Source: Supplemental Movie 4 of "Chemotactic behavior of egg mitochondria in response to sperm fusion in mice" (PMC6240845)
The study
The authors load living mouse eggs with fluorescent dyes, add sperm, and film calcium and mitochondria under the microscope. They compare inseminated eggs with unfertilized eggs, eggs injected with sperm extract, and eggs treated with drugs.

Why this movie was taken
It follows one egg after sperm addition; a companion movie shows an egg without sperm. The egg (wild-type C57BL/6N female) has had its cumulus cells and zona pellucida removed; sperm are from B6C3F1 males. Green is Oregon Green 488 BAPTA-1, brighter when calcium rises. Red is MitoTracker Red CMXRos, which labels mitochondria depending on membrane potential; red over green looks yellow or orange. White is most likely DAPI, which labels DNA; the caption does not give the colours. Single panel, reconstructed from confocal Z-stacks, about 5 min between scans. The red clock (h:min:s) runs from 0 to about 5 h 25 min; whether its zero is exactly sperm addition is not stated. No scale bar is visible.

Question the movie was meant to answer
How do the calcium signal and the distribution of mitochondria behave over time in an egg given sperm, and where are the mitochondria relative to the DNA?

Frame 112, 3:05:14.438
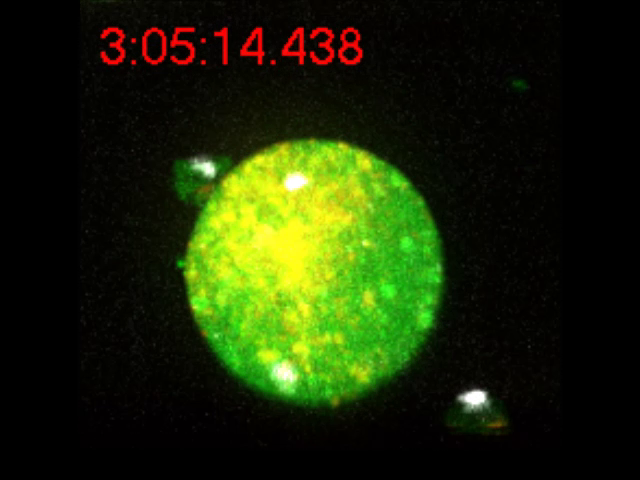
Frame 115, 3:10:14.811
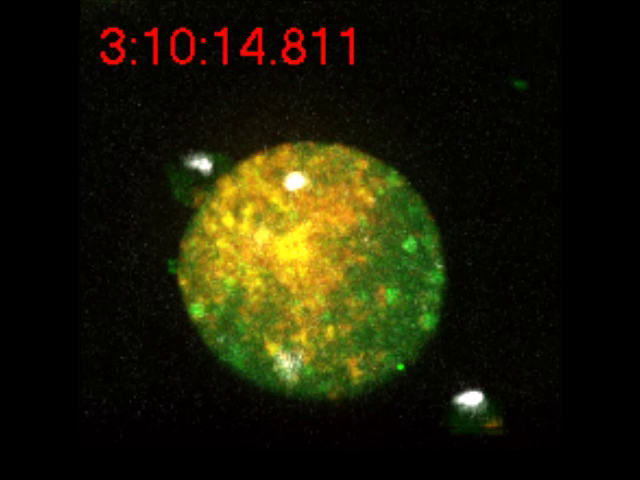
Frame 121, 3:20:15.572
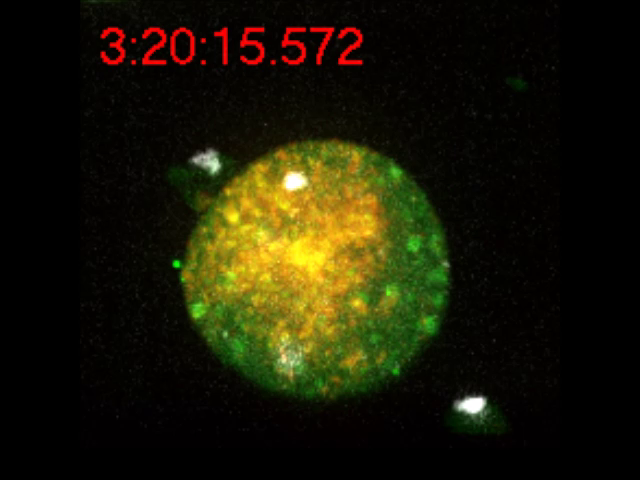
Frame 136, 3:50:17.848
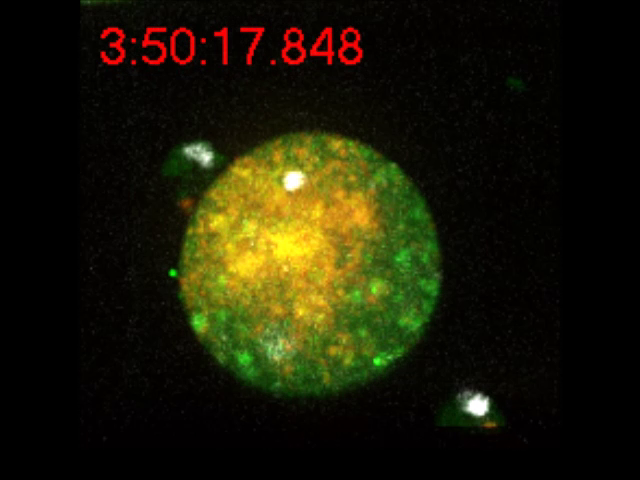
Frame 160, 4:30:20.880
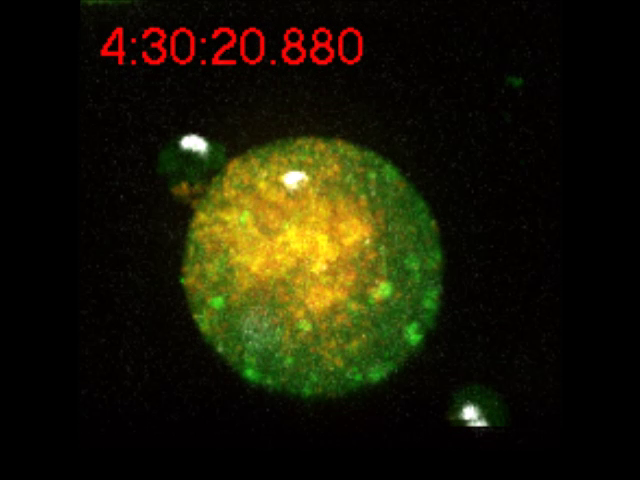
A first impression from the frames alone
Mitochondria consolidate centrally as both chromatin sets loosen, after the second calcium rise but not the first. Seen: two large egg-wide Oregon Green rises (10 min and 3:05) both recover by the next scan. After the first, MitoTracker clusters keep their places. By 3:20, within 15 min of the second, separate clusters blend into a central mass, outer cytoplasm loses signal, and the mass lasts to 5:25. Both chromatin sets spread in the same interval. Inference: calcium alone is not enough. A cell-cycle switch at meiotic exit, probably acting through microtubules, may set whether mitochondria move. One egg, and brightness that mixes mass with potential, leave cause open.

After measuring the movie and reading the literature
Egg mitochondria gather centrally as meiosis ends
About three hours after sperm were added, the mitochondrial signal of one mouse egg left the egg's edge and packed into the middle within about 15 minutes, around the time a calcium rise occurred and the egg and sperm DNA loosened; an earlier calcium rise in the same egg had no such effect.

A fertilized mouse egg finishes meiosis, expels a second polar body and turns both sets of DNA into pronuclei. In this one egg those events come with an abrupt rearrangement of mitochondria, and the first reader described it largely correctly. What drives it was not tested: no cell-cycle, actin or microtubule measurement exists, and the mitochondrial dye mixes amount with potential.

Two egg-wide calcium rises were sampled, at 10 and 185 minutes. After the first, the ratio of central to outer mitochondrial signal stayed near 1.9. After the second it went from 2.03 at 190 minutes to 2.72 at 200 and stayed near 2.6-3.0. The inward shift at 190-195 minutes is about six times ordinary scan-to-scan variation, and a separate outline fit reproduces it. Total signal barely changed.

Some measurements blur the picture. Clusters were fading from about 90 minutes, the ratio was creeping up before the rise, and the lower pole was already emptying. The bright top DNA spot never loosens; the DNA that loosens is the sperm DNA and a faint maternal remnant.

A bulge over the sperm DNA, probably the fertilization cone, was largest at 170 minutes and gone by 190 as that DNA moved inward. Cone flattening and actin-driven launch of the male pronucleus are known. But a second inseminated egg also lost a bulge, by about 5:05, with no abrupt mitochondrial step, so a causal link is unlikely to be general.

Other movies separate gathering from single calcium rises. The second inseminated egg gathered slowly, about 100 minutes after its last sampled rise. The egg given nucleus-free sperm extract gathered for hours after its last distinct peak, though it started early and lost total signal. The unfertilized egg did not gather. So gathering occurred in 3 of 3 activated eggs and 0 of 1 control, the sharp step in 1 of 3. Activation and progress out of meiosis fit better than any one rise, and sperm DNA is not needed. 'Calcium alone is not enough' is reasonable but unproved: 5-minute scans miss rises, as the paper admits.

The microtubule suggestion lacks support; the paper reports that latrunculin, not nocodazole, blocks redistribution, though it judged movement towards sperm.

The paper pictures this egg at 185 and 235 minutes but describes only earlier movement towards sperm. Central aggregation in activated one-cell eggs is already published. Only the speed and timing, in one egg, remain new. Rapid imaging of many fertilized and parthenogenetic eggs with a potential-independent label would test it.

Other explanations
1. The 185-min calcium rise alone triggers gathering. For: the step follows in 10-15 min. Against: the 10-min rise does nothing; Movie 1 gathers about 100 min after its last sampled rise; Movie 6 continues for hours after its last peak. Unsampled rises weaken all three. Sole trigger about 10%; contributor about 25%.
2. Calcium rise and gathering are both by-products of the same transition; compatible with the best explanation, about 50%.
3. Attraction to sperm DNA (the paper's 'chemotaxis'). Against as the cause of this step: the mass is central, sperm DNA lies at 0.65-0.7 R, lower-pole signal falls, and the extract egg without a sperm nucleus gathers. For: signal near the lower pole rises earlier (26 at 100 to 75 at 165 min), as the paper says. For this step about 5%.
4. Local potential or dye change instead of movement. Constant total argues against a global change; a local one is not excluded with CMXRos, and Movie 6 loses total signal. About 15%.
5. Rolling, focus or segmentation. Top and polar-body DNA keep position, radius changes by about 2%, two outline fits agree. About 5%.
6. Microtubule gathering. The paper reports that nocodazole does not stop movement to sperm and latrunculin blocks redistribution, but for a different movement; undecided.

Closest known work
Nearest: PMC9619047 (opened, passages): control parthenogenetic zygotes aggregate mitochondria at the centre and, by time-lapse, around pronuclei; more so without MIRO1; authors infer a switch to dynein traffic after fertilization. Same: central mass in activated eggs. Differs: no timing to meiotic exit or a calcium rise. Left as new: only the speed (10-15 min) and its coincidence with DNA loosening and bulge loss, in one egg.
PMC7864974 (opened, passages): cone flattening and actin launch of the male pronucleus. A search for 'mitochondri' returned no passage on mitochondrial gathering.
PMC10754276 (opened, passages): a sperm-induced, calcium-independent second ATP rise about 1 h after the first calcium rise. ATP, not position.
PMC4058113 (abstract only): MAPK decline begins during oscillations and completes after pronuclear formation.
PMC6240845: source paper, opened.

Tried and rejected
An earlier version of this report said the two slow eggs showed no recognised cone collapse; re-reading a check shows a bulge in Movie 1 that disappears by 5:05, so that argument is withdrawn and the cone explanation lowered. The Movie 1 bulge was judged by eye, not measured. First segmentation of Movie 6 followed red and gave wrong early radii; redone. The first scan of Movie 1 missegmented and was ignored. Movie 5's circle sat at the edge of its search range, so ratios are approximate. Brightness change, egg size (about 2%), rolling and saturation (5% falling to 2-3% of pixels) were checked for the main movie. A final enlarged view of the bulge was not obtained because calls ran out; it rests on outline measurement and stills.

